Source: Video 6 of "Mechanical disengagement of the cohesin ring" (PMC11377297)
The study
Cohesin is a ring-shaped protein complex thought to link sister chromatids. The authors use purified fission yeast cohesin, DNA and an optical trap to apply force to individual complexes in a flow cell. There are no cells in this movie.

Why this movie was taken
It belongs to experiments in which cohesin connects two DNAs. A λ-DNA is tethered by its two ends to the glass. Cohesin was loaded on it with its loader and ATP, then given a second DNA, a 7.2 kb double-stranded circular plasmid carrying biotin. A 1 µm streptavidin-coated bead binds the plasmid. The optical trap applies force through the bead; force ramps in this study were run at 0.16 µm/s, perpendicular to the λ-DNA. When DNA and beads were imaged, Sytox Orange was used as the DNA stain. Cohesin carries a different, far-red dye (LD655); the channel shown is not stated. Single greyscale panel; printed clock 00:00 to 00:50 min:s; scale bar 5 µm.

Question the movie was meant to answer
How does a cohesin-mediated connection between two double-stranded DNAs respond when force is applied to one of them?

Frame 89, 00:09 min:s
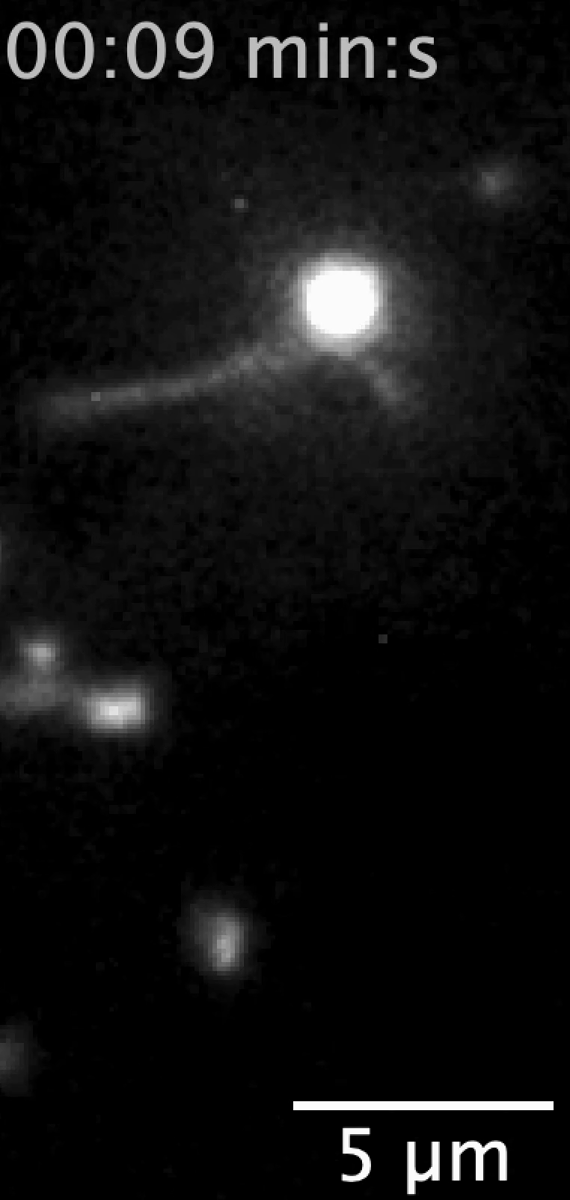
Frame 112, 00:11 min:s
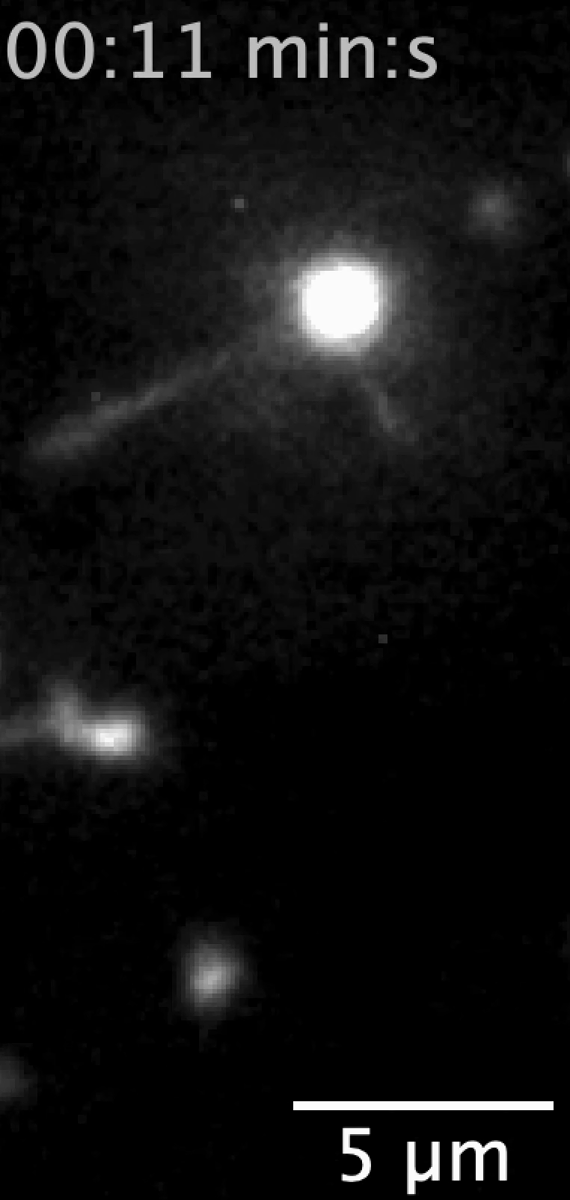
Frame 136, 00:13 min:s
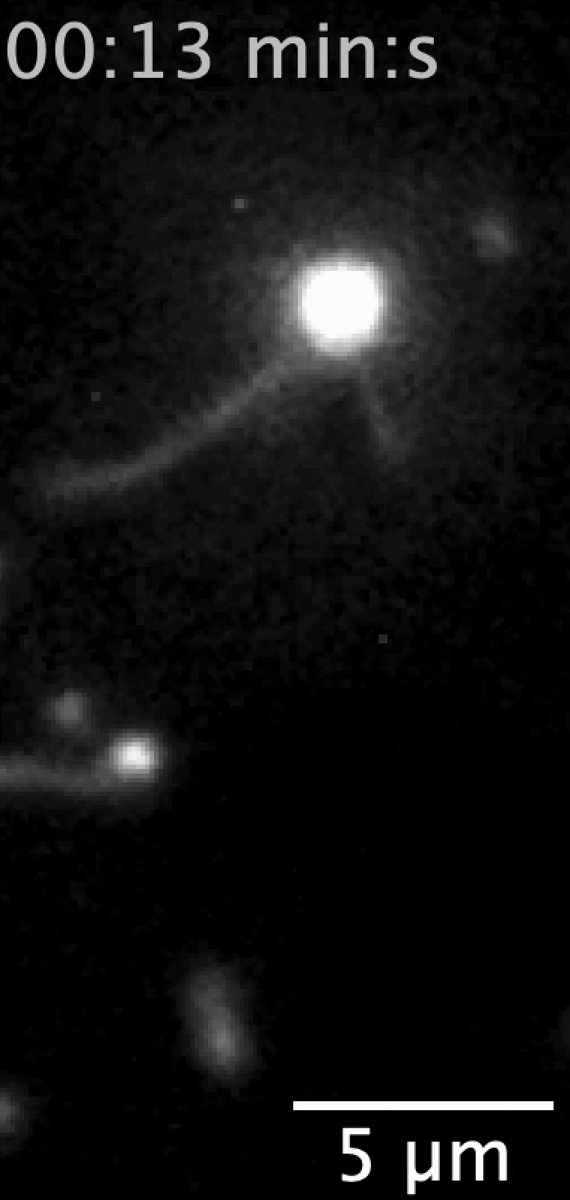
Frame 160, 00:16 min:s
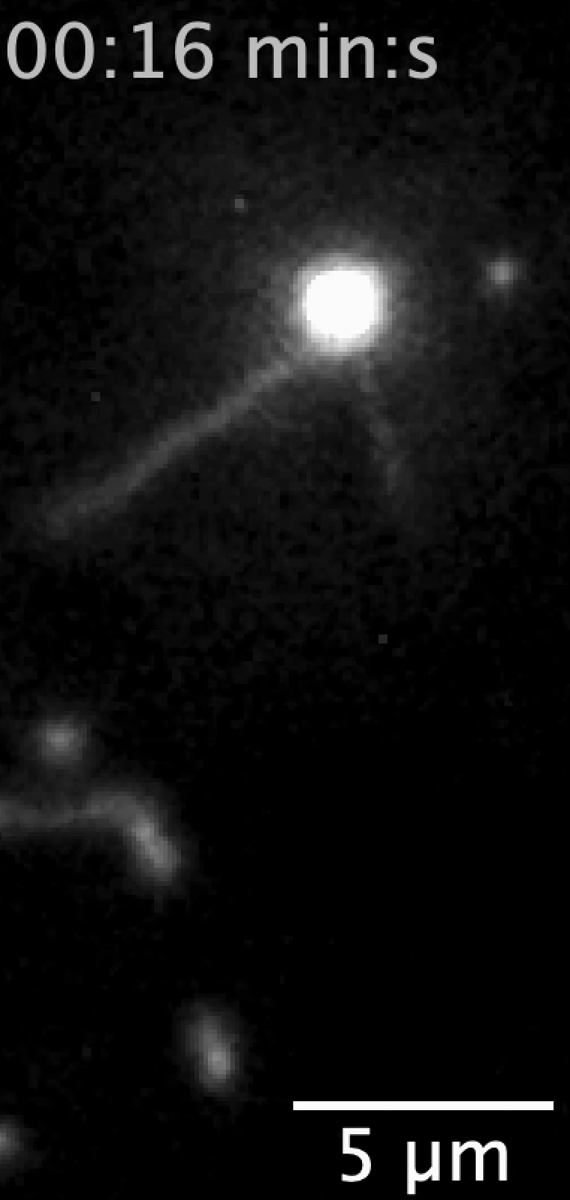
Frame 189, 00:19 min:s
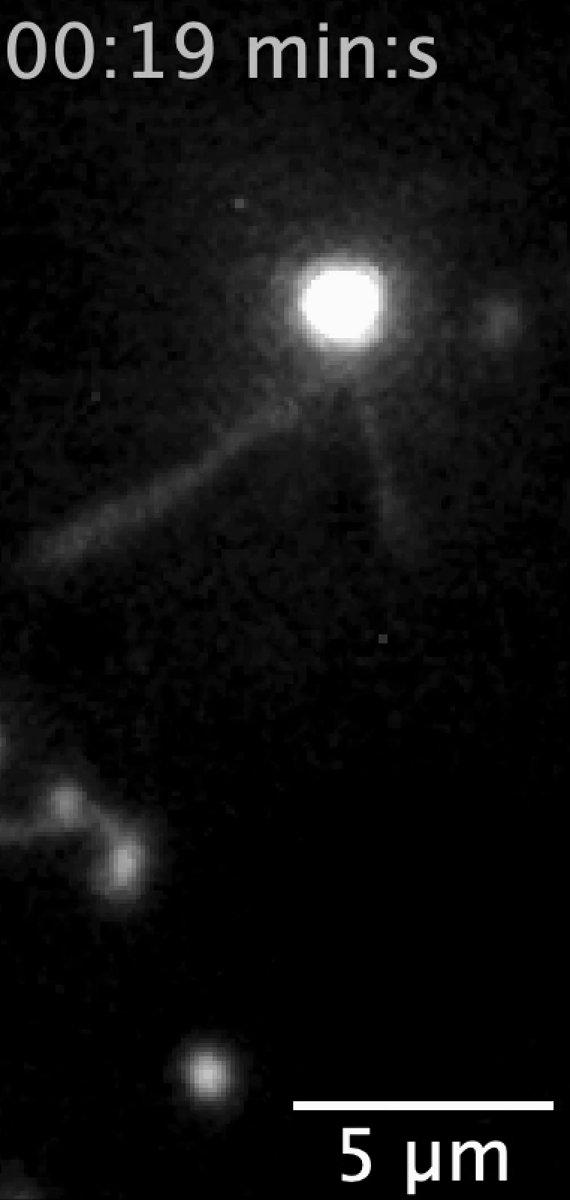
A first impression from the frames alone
The shorter arm grows several-fold while staying straight, so DNA may have passed through the cohesin link. Seen: the shorter arm is about 2 µm long when first clear (00:09), about 4.7 µm at 00:19 and about 10.2 µm at 00:39, and looks straight throughout. The longer arm goes only from about 6 to 10 µm and sags until about 00:20. The projected length ratio shifts from roughly 3:1 to 1:1. Known: with fixed DNA in each arm, an arm at 20-40% of its final length should be slack and wander visibly. Inference: if the arms ended with similar amounts of DNA, the shorter arm should have been the slacker one at 00:09-00:19, but the longer arm was. The link may have slid so that DNA moved from the longer to the shorter arm. If tensions were equal at 00:19 and 00:39, the length shares (about 62:38, then 50:50) would imply that several kilobases crossed. The late phase is hardest to explain without sliding: the shorter arm gains about 25% from 00:32 to 00:39 while already straight. My earlier account, that one anchor held and the other yielded, explains where the ends are but not where the extra DNA comes from. Without sliding, that arm needs reserve slack, heavy dye uptake or near-overstretching strain. Bead glare, the short arm's limited bending and projection all weaken this reading.

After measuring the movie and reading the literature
DNA may slip through a loaded cohesin link
In the one bridge that could be measured, while a bead pulled on one of two joined DNAs, the short arm of the tethered DNA gained a growing share of the DNA stain (about 26% to 42%), which fits several thousand base pairs slipping through the link, though slipping itself was not seen directly.

This is one molecule, and the direct tests (marks on the DNA, cohesin imaging, raw data) cannot be run from the movie. No other movie gave a repeat: 0 of 3 opened were measurable.

A bead pulls a plasmid that cohesin is reported to have joined to a surface-tethered λ-DNA, drawing it into a V until the link breaks. The short arm really grows, from 2.3 to 10.2 µm, while the long arm goes from 6.25 to 10.3 µm. Bead and anchors set these lengths, so the final 1:1 ratio alone shows nothing, and relative to its length the short arm is about as straight as the long one.

The first reader proposed measuring each arm's share of stain. The short arm's share rises from about 0.26 to 0.42, and the rise after 00:20 appears in five of five settings. The clearest contrast is at 00:15-00:19, when two thirds of the short arm is visible: it carries 0.60-0.65 of the long arm's stain per µm, where fixed DNA predicts 1.14-1.21. Keeping the early share instead would require about 2.4-fold stretch. DNA therefore probably entered the short arm, most simply through the link, roughly 6-8 kb.

Several results speak against this. At matched distance from the bead the ratio at 00:09-00:14 was 1.4-1.6, as fixed DNA predicts; height and tracing may explain it, but this was not proved. The long arm's stain dips and recovers instead of falling steadily. Early glare lowers short-arm readings by perhaps 10-20%. The last seven seconds, which the first reader found hardest to explain, show almost no change in share. A hidden loop near the bead is not excluded. The right anchor barely moved and stain after rupture was not higher, which argues against a large reserve. Sytox Orange binds more under tension, so absolute stain is unreliable.

The share is nearly flat before 00:19 and then rises, a possible sign of initial resistance, but one setting shows early exchange.

The paper reports almost free sliding of cohesin on one DNA; for the two-DNA link I found only detachment and force in what I opened, and Fig. 5b omits the informative frames. Fig. 4 and Extended Data Fig. 6 were not opened. Budding yeast two-DNA bridges are already known to slide (PMC6881171). At most, this is one probable case of a known behaviour in fission yeast cohesin pulled at right angles to the DNA; the mechanism is untested.

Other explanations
Hidden reserve: a loop under the bead glare (two contacts or two cohesins) or DNA peeled from the right anchor (about 18%). For: the short arm gains 1.3k while the long arm ends only about 0.5k lower. Against: right end roughly steady; no surplus after rupture; arms meet 0.56 µm from the bead centre, about its edge, which does not exclude a small loop.
Fixed DNA plus optical bias from height, focus, glare or tension-raised dye (about 16%). For: the matched-radius ratios at 00:09-00:14; tension raises Sytox Orange binding; arms total 20.5 µm against 16.3 µm contour; movie 5 arms differ by 40% at times. Against: at 00:15-00:19 it would have to hide a twofold difference; the injection test shows only about 6% loss early plus a 10-20% offset.
Bead or plasmid sliding on λ without cohesin (about 5%): cohesin is not imaged here.
Wrong scale or clock (about 3%): landmarks move at about 0.28 µm/s against the stated 0.16; shares and ratios are unaffected.

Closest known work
Nearest: PMC6881171 (passages opened). Budding yeast cohesin bridges between two λ-DNAs slide along one when the other is moved in x (3 of 3). Same: sliding while two dsDNAs are held. Left as new, if real: fission yeast cohesin with a captured plasmid, pulled perpendicular to the λ-DNA, one molecule, with stain shares.
PMC11377297 (source, opened): free sliding on one DNA.
PMC5167347 (opened): human cohesin diffuses at 1.72 µm²/s on one DNA.
PMC4557362 (opened): tension raises Sytox Orange binding.
PMC9234588 (abstract only): DNA slides through MukB; not cohesin.

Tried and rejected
First ridge tracer jumped between arms; replaced by dynamic-programming traces. Matched-radius density was set aside before 00:15 because arm heights differ and the long-arm trace was doubtful near the bead, but its early values fit fixed DNA and are reported as evidence against. Gaussian width gave no clear separation (0.16-0.20 µm short, 0.17-0.23 long). The box-sum after rupture (470-680k) used a different mask and is not comparable. Movie 2 landmark tracking hopped between spots. Drag as the cause of long-arm sag: hand estimate only.

